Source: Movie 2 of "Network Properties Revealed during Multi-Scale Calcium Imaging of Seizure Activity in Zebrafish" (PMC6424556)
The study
The authors combine fast spinning-disk confocal calcium imaging with local field potential recording in awake zebrafish larvae (5–6 days old), paralysed with pancuronium and embedded in agarose. They compare untreated larvae with larvae bathed in PTZ (a GABA-A receptor antagonist) or 4-AP (a potassium channel blocker).

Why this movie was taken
It is the whole-brain example for 4-AP (4 mM); imaging began at least 40 min after drug was added. Larvae are Tg(neurod1:GCaMP6f), nacre background: neurons express a calcium sensor, brighter when calcium rises; resting brightness also depends on expression level. Single greyscale panel, 5× objective. The whole-brain focal plane was set to include forebrain (pallium, habenula), optic tectum, cerebellum and hindbrain. Acquired at 20–30 Hz, played at 5× speed; no clock or scale bar.

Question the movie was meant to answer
Under 4-AP, does calcium signal change over time, in which parts of the brain, and how are changes in different regions and on the two sides related in time?

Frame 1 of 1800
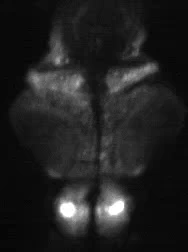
The brain of an awake larval zebrafish is seen from above, with neurod1-positive neurons reporting calcium through GCaMP6f. I read the head as pointing toward the two compact, very bright lobes, the forebrain (mostly pallium). The habenula should lie near their border with the midbrain but is not clearly separable. Behind them are the broad, dim optic tecta, then the cerebellum as two wing-like bands, and the hindbrain as lateral columns flanking a dark central gap, probably the fourth ventricle.

Normally, potassium currents end each action potential quickly, and inhibition limits how far excitation spreads. 4-AP blocks voltage-gated potassium channels, so spikes broaden and terminals release more transmitter, both excitatory and inhibitory. Local bursts may then recruit connected regions and cross commissures. Pancuronium prevents muscle contraction, so seizure-like activity can be followed with little movement.

The drug has already acted for at least 40 minutes, so this is not an untreated baseline. Both pallial lobes contain a saturated focus, while the cerebellum is intermediate and the tecta are dim. The foci could reflect high calcium, but strong expression or densely packed cells would look the same. The uneven cerebellar wings may only reflect a tilted head. One frame cannot show activity; changes within each region will.

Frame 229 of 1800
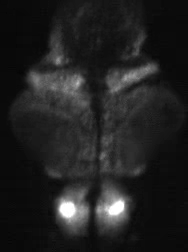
The hindbrain and cerebellum are already bursting together under 4-AP. Both lateral hindbrain columns and the outer cerebellar wings start bright and lose calcium to a quiet level by about frame 50, so a burst was probably under way or just over when the movie began. From about frame 113 all four rise again, by roughly 35 to 50% of their quiet brightness within some 15 frames, and fall halfway back about 20 frames after the peak. A weaker rise near 191 stays almost wholly in the hindbrain, clearer in the column on the thicker-wing side. By 229 the circuit is quiet.

A fast shared rise and slower fall fits synchronous firing, prolonged by blocked potassium channels, followed by calcium clearance and GCaMP6f unbinding. The hindbrain reaches half its rise about two frames before the cerebellum, which would fit mossy-fibre drive onto granule cells, although a slower cerebellar signal could look the same.

Tectal neuropil brightens diffusely by about 10% on the thicker-wing side and less on the other, perhaps weak recruitment with some scattered light. The pallium shows no comparable fast event, but saturation hides its foci.

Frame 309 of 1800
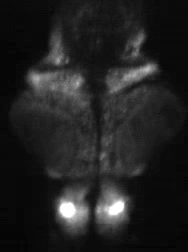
Hindbrain and cerebellar neurons enter a joint calcium rise at the end of this interval, breaking a quiet spell of about 100 frames. Through frame 296 they stay at their low level. From about frame 302 both lateral hindbrain columns and the outer parts of both cerebellar wings brighten, and they are still climbing at 309, by then some 35 to 55% above rest. The medial cerebellum changes far less and the unsaturated pallium shows no matching jump.

The cerebellar signal probably comes largely from granule cells, which are abundant neurod1-positive neurons. With repolarisation slowed by 4-AP, bursts and enhanced transmitter release could recruit linked cerebellar and hindbrain circuits. The column on the thinner-wing side reaches half its rise about two frames before its partner, so the sides are tightly coupled but perhaps not simultaneous.

The neuropil of both tecta begins to brighten diffusely as well, by about 5 to 9%, more than the cell layers beside the midline. That could be weak recruitment of tectal inputs, or partly scattered light. The tecta do not shift, so tilt is an unlikely cause.

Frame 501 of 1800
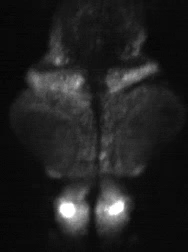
The burst reaches its peak and the hindbrain-cerebellar circuit then fires twice more before falling quiet. Both lateral hindbrain columns and the outer cerebellar wings are brightest around frames 313 to 322 and fade until about 370. They rise together again from about 372 and from about 446, peaking near 385 and 460, and are low by 501. The three onsets lie about 70 frames apart, so the circuit has moved into a rhythm.

Each rise takes about 10 to 15 frames and each fall to half roughly 12 to 25. Regular re-firing would fit synapses or inhibition that need a similar time to recover before 4-AP-enhanced release ignites the circuit again. In both later bursts the hindbrain reaches half its rise one to two frames before the cerebellum.

The tectal neuropil follows the first two bursts, staying about 10 to 15% raised until about 400, then settles. It may be weakly recruited, but its response shrinks rather than growing.

The pallium behaves differently: around the focus on the thicker-wing side, calcium starts a slow climb from about 430 that does not follow single bursts. Slow firing or a small focus change could produce it.

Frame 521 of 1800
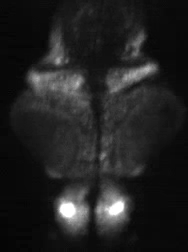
Hindbrain neurons enter another joint calcium rise with the cerebellum, again close to 70 frames after the last one. Both lateral hindbrain columns begin to rise at about frame 513 and are clearly brighter by 518, proportionally a little more on the side with the thinner cerebellar wing. The outer cerebellar wings rise only slightly by then and are brighter at 521, while the medial cerebellum lags far behind and the tecta barely change.

The hindbrain reaches half its rise two to three frames before the cerebellum. This order hints that hindbrain bursts, prolonged by 4-AP, drive cerebellar granule cells, perhaps through mossy fibres. Slower or weaker cerebellar signals could look the same. The two sides start within about one frame of each other, so neither clearly leads, which fits commissural coupling or shared input.

The even spacing suggests a circuit that recovers at a steady rate and fires again. The tecta stay in place through the rise, so movement is an unlikely source. The pallial patch beside the focus on the thicker-wing side keeps its slow climb without a jump at this onset.

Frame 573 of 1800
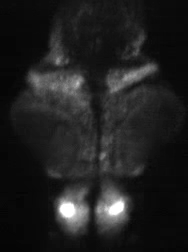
This hindbrain-cerebellar burst peaks and ends here, and calcium falls back without engaging the rest of the brain in a fast discharge. Both lateral hindbrain columns and the outer cerebellar wings are brightest at about frame 526, some 40 to 55% above rest, then fade together to half by about 545; by frame 573 the hindbrain is back near its quiet level. The medial cerebellum changes far less, and the tecta show only a diffuse change of a few per cent.

The rise took about 10 frames, whereas the fall takes tens. This asymmetry fits a synchronous discharge followed by calcium clearance and GCaMP6f unbinding, perhaps with some residual firing, better than a brief tilt.

Decay on both sides suggests that they share the end of the burst as well as its start. Inhibition may end each burst: in rodent hippocampal slices 4-AP strengthens and prolongs inhibitory responses as well as causing discharges (PMC9581276). Remaining potassium currents or transmitter depletion could do the same.

The pallial patch beside the focus on the thicker-wing side goes on brightening slowly, at its own pace.

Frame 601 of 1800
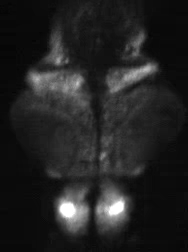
Hindbrain neurons fire another joint burst with the cerebellum, keeping to the rhythm. Both lateral hindbrain columns are still at their low level at frame 587, are brighter by 592, and stay raised to 601. The outer cerebellar wings follow by about two frames and are clearly up by 596, while the medial cerebellum changes less and the tecta and most of the unsaturated pallium show no comparable rise.

The hindbrain again rises first, which strengthens the idea that it drives cerebellar granule cells, although a slower or weaker cerebellar signal could still explain the lag. The column on the thinner-wing side reaches half its rise about one frame before its partner, a lead too small to settle which side starts.

This onset follows the previous one by about 74 frames, and the three gaps before it were all close to 70. The circuit is therefore re-firing on a fairly regular cycle, as expected if each burst leaves depression or inhibition that takes a similar time to clear before 4-AP-enhanced release ignites it again. A pacemaking input from elsewhere would give the same spacing.

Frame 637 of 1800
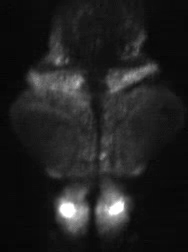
The hindbrain-cerebellar burst winds down here, and calcium falls on both sides without a new discharge or spread to the rest of the brain. Both lateral hindbrain columns fade steadily from frame 601, and by 637 they are back near their quiet level. The outer cerebellar wings decline over the same frames. The medial cerebellum changes less, and the tecta do not brighten late.

The fall again takes tens of frames, against about ten for the rise. If each movie frame is one acquired frame, it lasts over a second in all, longer than GCaMP6f usually needs to relax after one spike. Prolonged spikes under 4-AP probably leave a large calcium load to clear, or some cells keep firing.

Every burst so far has subsided within the same circuit, so regular re-firing has not built into wider recruitment. The pallial patch beside the focus on the thicker-wing side has meanwhile climbed to about 20% above its level near frame 400. It rises smoothly through several bursts, so it is not simply driven by them.

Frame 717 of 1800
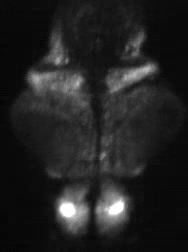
Hindbrain neurons keep bursting with the cerebellum, firing twice more in this interval. Both lateral hindbrain columns are still low at frame 650, rise from about 657, are bright at 664, and fade through 677 and 690 to a low level by 704. They rise again from about 709 and are bright at 717, along with the outer cerebellar wings. The medial cerebellum joins only weakly, and the tecta show no comparable rise.

The onsets fall about 70 and then 52 frames after the one before, continuing a rhythm that has now lasted through seven bursts, with a slight shortening at the end. Enhanced transmitter release under 4-AP could re-ignite the circuit each time recovery from depression or inhibition permits, though patterned input from elsewhere is also possible.

In both bursts the hindbrain reaches half its rise about two frames before the cerebellum, while the two hindbrain columns differ by less than one frame. The order between regions is thus repeating itself, whereas neither side leads clearly.

The tecta stay in place through both bursts, which makes movement an unlikely contributor.

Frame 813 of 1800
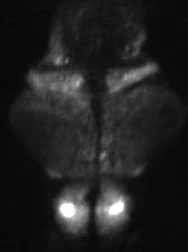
The burst in progress subsides, and the hindbrain-cerebellar circuit fires once more, more weakly, before falling quiet. Both lateral hindbrain columns fade from just after frame 717 to a low level by 765, and the outer cerebellar wings dim with them. From about 767 all four rise again, peak near 775, and decline through 797 to 813. The medial cerebellum, tecta and unsaturated pallium show no matching rise.

The onset comes about 57 frames after the previous one, so the rhythm continues. At its peak the column on the thicker-wing side gains only about 22% and the cerebellar wings 19 to 26%, against 32 to 42% at the burst before. Fewer cells may have fired, perhaps because transmitter stores or excitability had only partly recovered after two short gaps. The hindbrain again reaches half its rise about two frames before the cerebellum, and the two columns rise together.

Repeated firing under 4-AP still has not recruited the midbrain or forebrain in a fast discharge, so connections out of this circuit, or inhibition around it, probably limit spread.

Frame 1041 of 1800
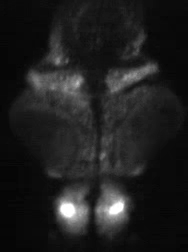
The hindbrain-cerebellar circuit fires two more full bursts and only then slows down. Both lateral hindbrain columns and the outer cerebellar wings rise from about frame 848 to a peak near 859, by some 30 to 55%, fade, and rise again from about 910 to a smaller peak near 920. By 965 they are back near the quiet level. The only later sign is a faint rise of about 10% in the column on the thicker-wing side from about 1013, with little change in the other column and almost none in the cerebellum.

These onsets lie about 80 and 60 frames after the ones before, ending a run of ten bursts spaced 52 to 81 frames apart. By 1041 more than 130 frames have passed without a full burst. With 4-AP still present, the longer wait probably reflects slower recovery, such as transmitter depletion, lingering inhibition or calcium-activated potassium currents, none of which calcium imaging can separate here. The faint event near 1013 may be an ignition that failed to spread.

The hindbrain again leads the cerebellum by between one and two frames. The tecta show no clear fast rise.

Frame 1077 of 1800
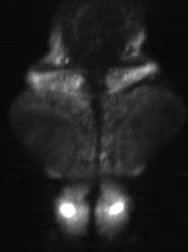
The hindbrain-cerebellar circuit ends its pause and fires again, and this time part of one tectum is active with it. Both lateral hindbrain columns hold their quiet level to about frame 1069. By 1071 to 1072 the column on the thinner-wing side has made about 40% of its rise and its partner about 20%; by 1077 both columns and the outer cerebellar wings are up. The medial cerebellum joins only weakly.

In the lateral tectal neuropil on the thicker-wing side, a confined patch begins to brighten by 1069 and is nearly 50% above rest by 1078, with little change at the matching place in the opposite tectum. It starts within about three frames of the hindbrain, perhaps just before it. Shared input, a tectal signal reaching the hindbrain, or chance could explain that. Zebrafish tectal assemblies also fire spontaneously without the drug (PMC6021757).

The hindbrain onset comes about 160 frames after the last full burst, twice the usual gap, so the pause was reversible. The thinner-wing column is ahead of its partner by one to two frames and of the cerebellum by about the same.

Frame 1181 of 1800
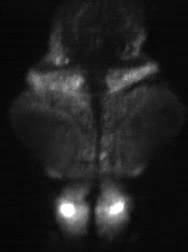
The burst peaks and fades, and the hindbrain-cerebellar circuit then fires again before its calcium falls once more. Both lateral hindbrain columns are brightest near frame 1085, dim to a low at 1129, rise again from about 1138 to a peak near 1150, and decline through 1164 to 1181. The outer cerebellar wings follow the same course, while the medial cerebellum changes less.

The one-sided tectal patch on the thicker-wing side holds its calcium to about 1100 and is nearly back to rest by about 1130. It does not spread across its own tectum or to the other one, and it does not return with the second burst, so the circuit can fire without it. At the back edge of the forebrain on the same side, near where the habenula should lie, calcium also rises by roughly 10 to 15% around 1090 and falls again; I cannot tell which nucleus this is.

This onset falls about 68 frames after the previous one, the same spacing as in the earlier long run. The hindbrain reaches half its rise about two frames before the cerebellum, with the two sides less than a frame apart.

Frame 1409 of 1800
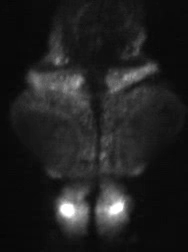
The hindbrain-cerebellar circuit fires one full burst here, with a weaker, less complete event on either side of it. From about frame 1204 the column on the thicker-wing side rises by some 14% and the rest barely follow. From about 1244 both hindbrain columns rise equally, by about 35%, and both outer cerebellar wings by about 25%. From about 1330 the column on the thinner-wing side gains about 30% and its partner less than 20%, with only about 10% in the thinner wing and almost nothing in the thicker one. By 1371 to 1409 all are quiet.

The weak events show that one hindbrain column can fire with little from its partner, and that hindbrain firing can largely fail to recruit the cerebellum. Each side may thus carry its own excitable network, with commissural and mossy-fibre links that are normally strong enough to make the bursts joint. Partial recovery from synaptic depression or inhibition could explain why these ignitions stayed small.

Even in the full burst the cerebellum lags the hindbrain by about three frames, the longest lag so far. The tecta and unsaturated pallium show no matching rise.

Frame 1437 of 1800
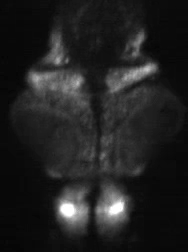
Hindbrain neurons fire another full joint burst with the cerebellum. Both lateral hindbrain columns are just starting to rise by about frame 1429. At 1432 the column on the thinner-wing side has made more of its rise than its partner, and by 1437 both columns and the outer cerebellar wings are strongly up, the columns by about 50 to 60%. The medial cerebellum, tecta and unsaturated pallium show no comparable rise.

The thinner-wing column reaches half its rise about one and a half frames before its partner and two before the cerebellum. This repeats the order at several earlier bursts, strengthening the case that hindbrain activity reaches granule cells. Uneven sampling in a tilted head could still produce the lead between the sides.

The onset follows the last full burst by about 185 frames, and the weaker one-sided event by about 100. These large rises after a long wait fit a circuit whose transmitter stores or excitability have had time to recover under 4-AP. The tecta stay in place, so movement is unlikely to contribute.

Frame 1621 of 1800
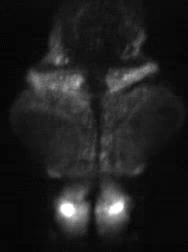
The hindbrain-cerebellar circuit peaks, then fires two more bursts about 67 and 56 frames apart. Both lateral hindbrain columns and the outer cerebellar wings dim from just after 1440, rise again from about 1496, fade only partly, rise from about 1552, peak near 1562, and are low by 1621.

The burst at 1496 is the strongest the cerebellum has shown, about 55% in both wings, and the hindbrain balance is reversed: the column on the thicker-wing side gains nearly 60% and its partner only about 35%. Cerebellar recruitment can therefore be maximal when the other column dominates, which argues against a fixed leading side and against tilt as the whole cause of side differences. At 1552 the thinner-wing column is again the larger and about one frame earlier. The hindbrain precedes the cerebellum by about two frames in both.

The tectal neuropil brightens diffusely after 1496, by about 10 to 15% around 1510 to 1525, so strong bursts may draw in the tectum weakly. Short gaps after a long wait suggest that release is easily re-ignited once the circuit has recovered.

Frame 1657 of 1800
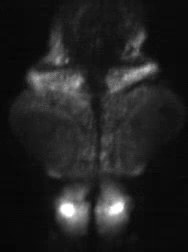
The hindbrain-cerebellar circuit fires again. Both lateral hindbrain columns stay quiet through frame 1645. By 1651 both are clearly brighter, the one on the thinner-wing side having made slightly more of its rise, with a smaller change in the cerebellar wings. By 1657 both columns and the outer parts of both wings are up, while the medial cerebellum changes less and the tecta and unsaturated pallium show no comparable rise.

The two columns reach half their rise within half a frame of each other, so this burst shows tight coupling rather than a leading side. Across earlier bursts the thinner-wing column was sometimes one to two frames ahead, sometimes level and once slightly behind, which suits two mutually coupled columns better than one fixed focus. The cerebellum follows the hindbrain by nearly two frames, as in every full burst.

The onset comes about 96 frames after the previous one, longer than the 56 to 67 just before and than the 52 to 81 of the early run. Recovery from synaptic depression or inhibition may now take longer after a strong series. The tecta do not shift, so movement is unlikely to contribute.

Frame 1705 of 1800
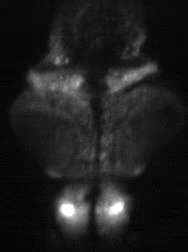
The hindbrain-cerebellar burst runs down here, and calcium falls on both sides without a new discharge or recruitment of the midbrain or forebrain. Both lateral hindbrain columns peak by about 1660, then fade smoothly, are plainly dimmer by about 1689 and reach their quiet level by 1705. The outer cerebellar wings decline over the same frames, while the medial cerebellum changes less and neither the tecta nor the unsaturated pallium rises late.

The smooth fall, with no visible re-brightening, suggests that synchronous firing had largely stopped and that neurons were clearing the calcium load left by 4-AP-prolonged spikes, although declining residual firing would look similar. Both columns need about 18 frames to lose half their signal, as in most earlier bursts, so the clearance looks the same on both sides whatever the order at onset. These 48 frames are shorter than every gap between full bursts so far, so they cannot show whether firing has paused.

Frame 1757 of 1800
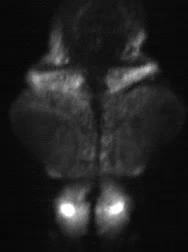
Hindbrain neurons fire another joint burst with the cerebellum. Both lateral hindbrain columns leave their quiet level at about frame 1746 and are already brighter at 1748, when the cerebellar wings have barely moved; by 1757 all four are near their peak, some 40 to 55% above rest. The medial cerebellum, tecta and unsaturated pallium show no comparable rise, which argues against a global light change.

The onset comes about 98 frames after the last, almost the same as the gap before it. The latest bursts are thus slower than the early run, as expected if each discharge now leaves depression or inhibition that takes longer to fade before 4-AP-enhanced release re-ignites the circuit.

The thinner-wing column reaches half its rise about one and a half frames before its partner, and the hindbrain as a whole about one and a half before the cerebellum. The second order has held at every full burst, so hindbrain drive onto granule cells is well supported, apart from the caveat that cerebellar signals may simply develop more slowly. The tecta stay in place, so movement is unlikely to contribute.

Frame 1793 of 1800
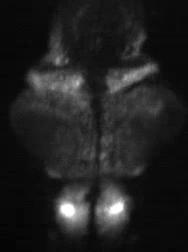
The hindbrain-cerebellar burst decays here, and as it fades a group of tectal neurons becomes strongly active. Both lateral hindbrain columns and the outer cerebellar wings dim from about 1760. In the tectum on the thinner-wing side, calcium rises in a patch of the caudolateral part from about 1777, is plain by 1783, and has doubled by 1789, while the opposite tectum shows no matching rise.

A confined, one-sided signal fits local assembly firing, in cell bodies or neuropil, better than tilt or a light change. It is the second such event: near frame 1070 a smaller patch lit up in the other tectum. That one began with the burst or just before it, whereas this one begins about 30 frames after burst onset. The changed side and timing make a fixed route from hindbrain to tectum less likely, and tectal assemblies are known to fire spontaneously in the absence of stimulation (PMC6021757), so coincidence is plausible.

The caudal part of the forebrain lobes also brightens slightly, by 5 to 10% around 1780, but nothing amounts to brain-wide spread.

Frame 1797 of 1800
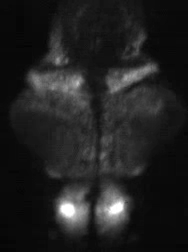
The brain changes little over these four frames. The small tectal assembly on the thinner-wing side is perhaps starting to lose calcium: its caudolateral patch is still about twice its resting brightness, slightly below its level a few frames earlier. It has not spread to the opposite tectum, which fits a brief local discharge better than the start of midbrain seizure spread. The hindbrain columns and outer cerebellar wings are within about 10% of their quiet level.

Over the movie, 4-AP therefore goes with nineteen full bursts shared by hindbrain and cerebellum on both sides, usually 52 to 106 frames apart with three longer waits, and no brain-wide discharge. Enhanced transmitter release probably ignites each burst, and depression or inhibition probably ends it. In the study's untreated example the same regions vary by only a few per cent, and in its PTZ example almost the whole brain lights up, so this pattern is probably drug-related and different in kind from the PTZ one. One larva per condition cannot prove that, and saturation could still hide fast activity in the pallial foci.

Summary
Under 4-AP, neurons of the lateral hindbrain and outer cerebellum form a coupled circuit that fires and recovers about nineteen times, while the rest of the brain does not join in a brain-wide discharge. A burst is already fading at frame 1. Full bursts then start near 113, 302, 372, 446, 513, 587, 657, 709, 767, 848, 910, 1070, 1138, 1244, 1429, 1496, 1552, 1648 and 1746. From 302 to 910 they keep a rhythm of 52 to 81 frames; waits of 160 to 190 frames precede those at 302, 1070 and 1429. Weaker events near 191, 1013, 1204 and 1330 stay mostly in the hindbrain, often on one side. Full bursts raise the signal by about 20 to 60% within 10 to 20 frames and lose half of it in about 18 more, returning near the same quiet level throughout.

Tectal neuropil brightens diffusely, by about 10 to 15%, with a few of the bursts. Confined one-sided patches appear in one tectum near 1069 and in the other near 1777. Pallial signal changes slowly: beside the focus on the thicker-wing side it climbs from about 430, stays high to about 800, then sinks, and the saturated foci shrink by about a third by the end. A small focus change could contribute to that.

Blocked potassium channels probably prolong spikes and increase transmitter release, igniting each burst; depression or inhibition probably ends it. These mechanisms are inferred.

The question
Calcium changes clearly over time, mainly in the lateral hindbrain and outer cerebellum. The tectum joins weakly or locally, the unsaturated pallium mostly drifts slowly, and the habenula cannot be resolved.

The two sides are tightly coupled: their hindbrain columns reach half-rise within about two frames of each other, the thinner-wing side ahead by 0.7 frame on average but not always. The hindbrain precedes the cerebellum in all nineteen bursts, by one to three frames. This order is consistent, though only every third frame was read and a slower cerebellar signal could mimic it.

In the untreated example hindbrain and cerebellum vary by only a few per cent, though that file is heavily compressed. In the PTZ example forebrain, tectum, cerebellum and hindbrain rise together, several-fold in places. The 4-AP pattern is therefore intermediate and regional. With one larva per condition and no field potential, neither drug causation nor seizure identity is established.

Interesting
1. The bursts are brief, recurrent and confined, which resembles interictal-like discharges more than a full seizure; in rodent slices 4-AP produces such discharges while strengthening inhibition (PMC9581276). They could instead be motor commands for attempted swims. Moderate to low confidence. Test with field potential and motor-nerve recording.

2. The partial events (1204, 1330) and the burst at 1496, when the thicker-wing column dominated, suggest two excitable hindbrain columns linked by commissures, rather than one fixed focus. Moderate confidence in the asymmetry, low in the wiring. Test by analysing every frame, imaging more larvae, and silencing one column or the commissural neurons.

3. The two tectal patches lie on opposite sides, one starting with a burst (1069) and one about 30 frames after a burst's onset (1777). Both rises are clear; a link to the bursts is not. Independent assemblies, known to fire spontaneously in the tectum (PMC6021757), are as likely. Test with longer recordings, comparing tectal timing with shuffled burst times in treated and untreated larvae.

